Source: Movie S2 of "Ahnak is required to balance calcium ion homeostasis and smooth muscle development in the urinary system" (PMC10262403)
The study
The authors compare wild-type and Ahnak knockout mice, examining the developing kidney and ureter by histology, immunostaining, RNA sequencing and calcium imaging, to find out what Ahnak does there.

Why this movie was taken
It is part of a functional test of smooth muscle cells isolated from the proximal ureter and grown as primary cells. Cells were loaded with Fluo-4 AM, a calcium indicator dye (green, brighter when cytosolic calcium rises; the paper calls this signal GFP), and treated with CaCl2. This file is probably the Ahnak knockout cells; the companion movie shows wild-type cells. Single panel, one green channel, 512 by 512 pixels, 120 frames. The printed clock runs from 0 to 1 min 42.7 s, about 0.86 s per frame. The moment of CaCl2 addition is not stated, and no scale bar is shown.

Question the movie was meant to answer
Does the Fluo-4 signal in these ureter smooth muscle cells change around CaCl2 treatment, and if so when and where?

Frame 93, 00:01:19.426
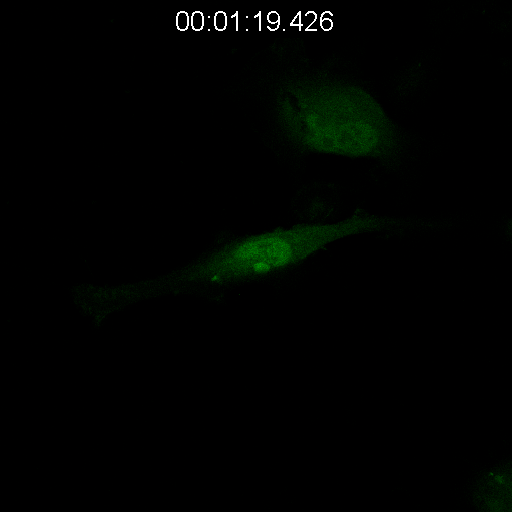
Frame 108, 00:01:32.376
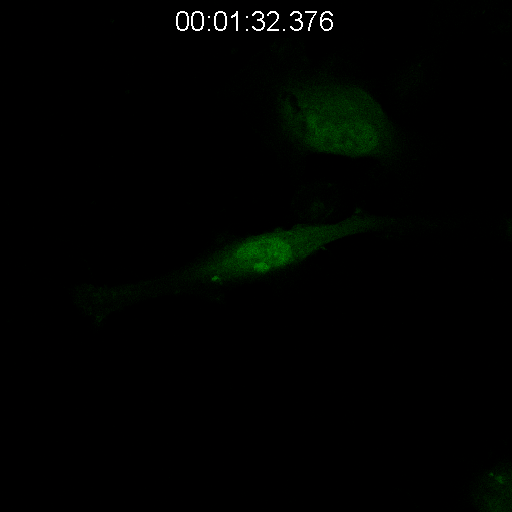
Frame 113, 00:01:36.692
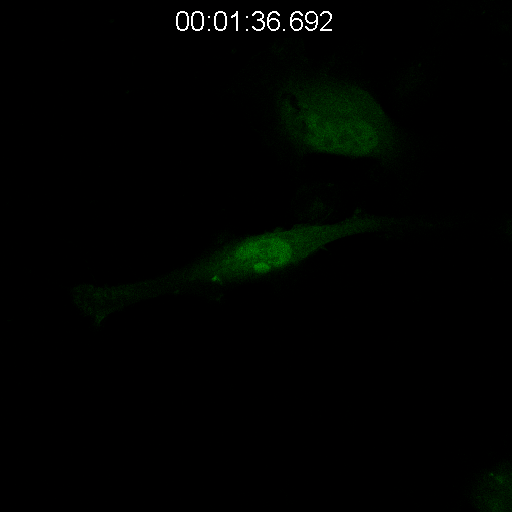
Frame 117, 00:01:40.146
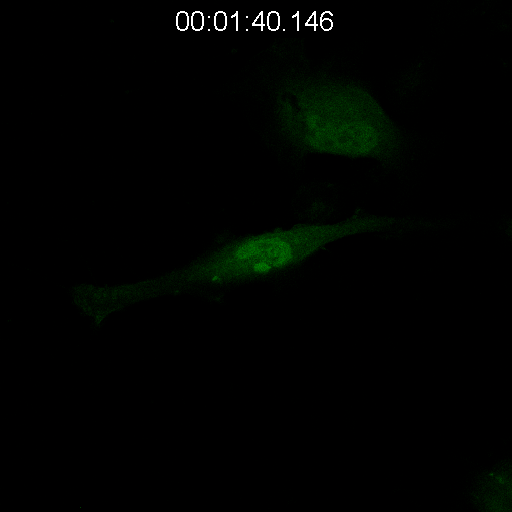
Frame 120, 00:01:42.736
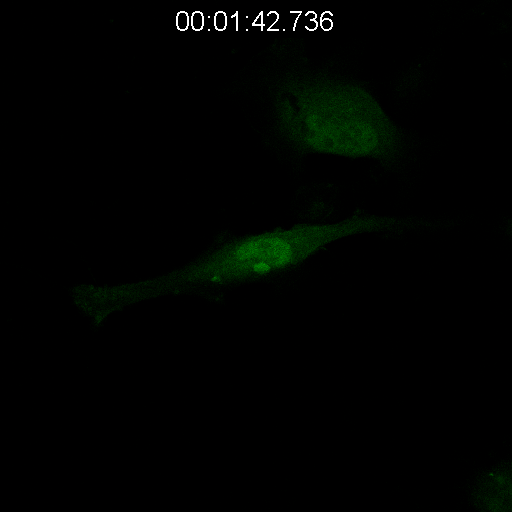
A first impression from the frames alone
Late Fluo-4 rise confined to one foot, over 80 s after the field-wide rise began. Seen: from about 93 s the foot brightens to about twice its level near 90 s and passes every earlier level. Other thin regions gain only 35 to 40%, both nuclei keep fading, and the foot's pattern does not change. Inference: this is probably a local calcium rise, so this supposedly non-responding cell may still admit or release calcium at one end, late and out of step with its body. Known: Orai1 gathers at the tips of leading-edge protrusions in arterial smooth muscle [PMC8095186], so local store-operated entry is plausible. Store release, mechanical activation of the adhesion, or a source beyond the field edge are alternatives. Two cautions apply: the foot is dim, so a clipped black level would inflate its percentage change, and a change in foot height could add signal. The movie ends before the rise peaks.

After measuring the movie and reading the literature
Late calcium wave in a supposedly silent cell
In one movie of one presumed knockout ureter muscle cell, published as not responding to calcium, one end of the cell roughly doubles in brightness in the last ten seconds, and the rise spreads part of the way toward the cell body as a slow calcium wave would.

This is one event, in one cell, in one of two movies, and the tests that would name its cause cannot be run: there is no inert dye, z-stack, blocker or repeat. The cell is the one the paper shows as its knockout example: Fig 5Q,R is the same spindle cell, rotated, at 0 and 20 s. The paper calls it unresponsive.

For the first 90 s that is fair. The foot, the process and the margins of the neighbouring broad cell brighten and dim together while the nuclei follow a different course. That is what focal drift does to thin and thick parts, and the neighbour's signals with time predict the foot with R2 0.97.

From about 93 s this breaks. The foot goes from 5.4 to 11.3 grey levels, above anything earlier, while the neighbour's margins gain 26-40% and the nuclei fade. The first reader's measurement is right, but the rise is not confined to the foot. It includes the process and arrives later further in: half of the local final rise is reached at 94.6-95.0 s next to the foot and 97.6 s about 17-23 um inward, with non-overlapping intervals, with or without the focus model. Two earlier focus swings on the same pixels show no comparable delay. Speed is about 6-8 um/s by this timing and 4-6 um/s by fixed thresholds, with scale taken from the figure's bar.

Some results go the other way. Beyond x=158 no further delay can be shown, so my longer fixed-threshold delays there partly reflect smaller amplitude. The cell's far right process keeps a 10% late excess (3.6 s.d.), and the near right process a deficit, so the focus correction is imperfect, by about 0.3-0.4 level beside the foot's 5. Width next to the foot grows at half-maximum, though hardly at a fixed threshold.

I put a local, spreading calcium rise at about 75%. Local thickening or tilt is the main rival. Simple diffusion models fit poorly with three choices of geometry, but that does not prove regeneration. Entry versus store release is untested. Larger store-operated entry at the front of arterial myocytes is known (PMC8095186), and waves of 2-30 um/s are ordinary in smooth muscle (PMC3567057).

The paper does not describe the event. Its still at 20 s is too early, and Fig 5S only dips near 90 s and turns slightly up, as the whole-cell mean does (+10%) while the left third doubles. The companion movie shows nothing alike.

CaCl2 timing is not given, so the event may be spontaneous. What remains is narrow: one published 'non-responder' probably does raise calcium at one end, late, and whole-cell averages dilute it. Longer recordings of both genotypes, read along the cell axis with an inert dye, would decide.

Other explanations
Local mechanical change (thickening, or tilt progressively into focus), about 15%: could give a travelling rise without calcium; cannot be tested without z-stack or inert dye. Against: half-maximum width at x=126-189 changes by <=3 px, fixed-threshold width near the foot 27 to 29 px, no shift, same texture. For: half-maximum width at x=112 goes from 13 to 20 px, but it was 17 px in an earlier focus swing too.
Focus drift alone, about 4%: real, and explains the earlier swings (foot R2 0.97, frames 16-104), but not the late excess or its ordered delay.
Passive diffusion from a local entry or release site: this is a calcium rise too, so it counts inside the 75%; poor fit, not excluded.
Black-level clipping, about 1%: absolute gain about 5 levels against 0.3-1.2 in other thin regions.
Illumination, splice or decoding fault, <1%: other regions unaffected, frame differences even.
Remainder, about 4%: other causes, e.g. dye or a neighbour's contact; a thin strand runs left from the foot.
Orai1 entry, Piezo1 at the adhesion, IP3-receptor release: compatible mechanisms, none tested.

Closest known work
Nearest opened: PMC3567057, cultured rat aortic smooth muscle: IP3-receptor waves of store depletion after endothelin, slowing with distance; it cites 2-30 um/s for smooth-muscle calcium waves and Neylon et al. for waves crossing cultured human cells from an initiation site. Same: cultured smooth muscle, travelling front, compatible speed. Differs: agonist, store signal, origin near the nucleus and not the periphery, no Ahnak. 
PMC8095186 (opened): larger store-operated entry at the front than the body of polarised human arterial myocytes, Orai1 at protrusion tips. Same: end-of-cell calcium. Differs: store depletion imposed, no wave in the passages read. 
PMC6685976 (opened): peripheral Piezo1 flickers at traction hotspots. Differs: small and spatially restricted, in fibroblasts and stem cells. 
PMC10262403 (source, opened). PMC6692256 (abstract opening only): Ahnak and the L-type channel in brain. 
Left as new: only that one example cell published as unresponsive, Ahnak-null by the match to Fig 5, shows a late end-initiated rise. Ten searches found no such report, which is not proof of absence.

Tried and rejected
Clipping as the cause; focus drift as the full cause; lateral drift and foot spreading; 'confined to one foot' and 'next to the field edge'; a late local event in the companion movie. Delay as a pure threshold effect of smaller amplitude: rejected between x=110 and x=158, but the longer fixed-threshold delays beyond x=158 (98-100 s) are withdrawn as evidence of travel. My first one-dimensional diffusion test was too simple; varying cross-section was added and still fits poorly, without deciding. No point of origin inside the foot could be resolved at 0.86 s per frame.

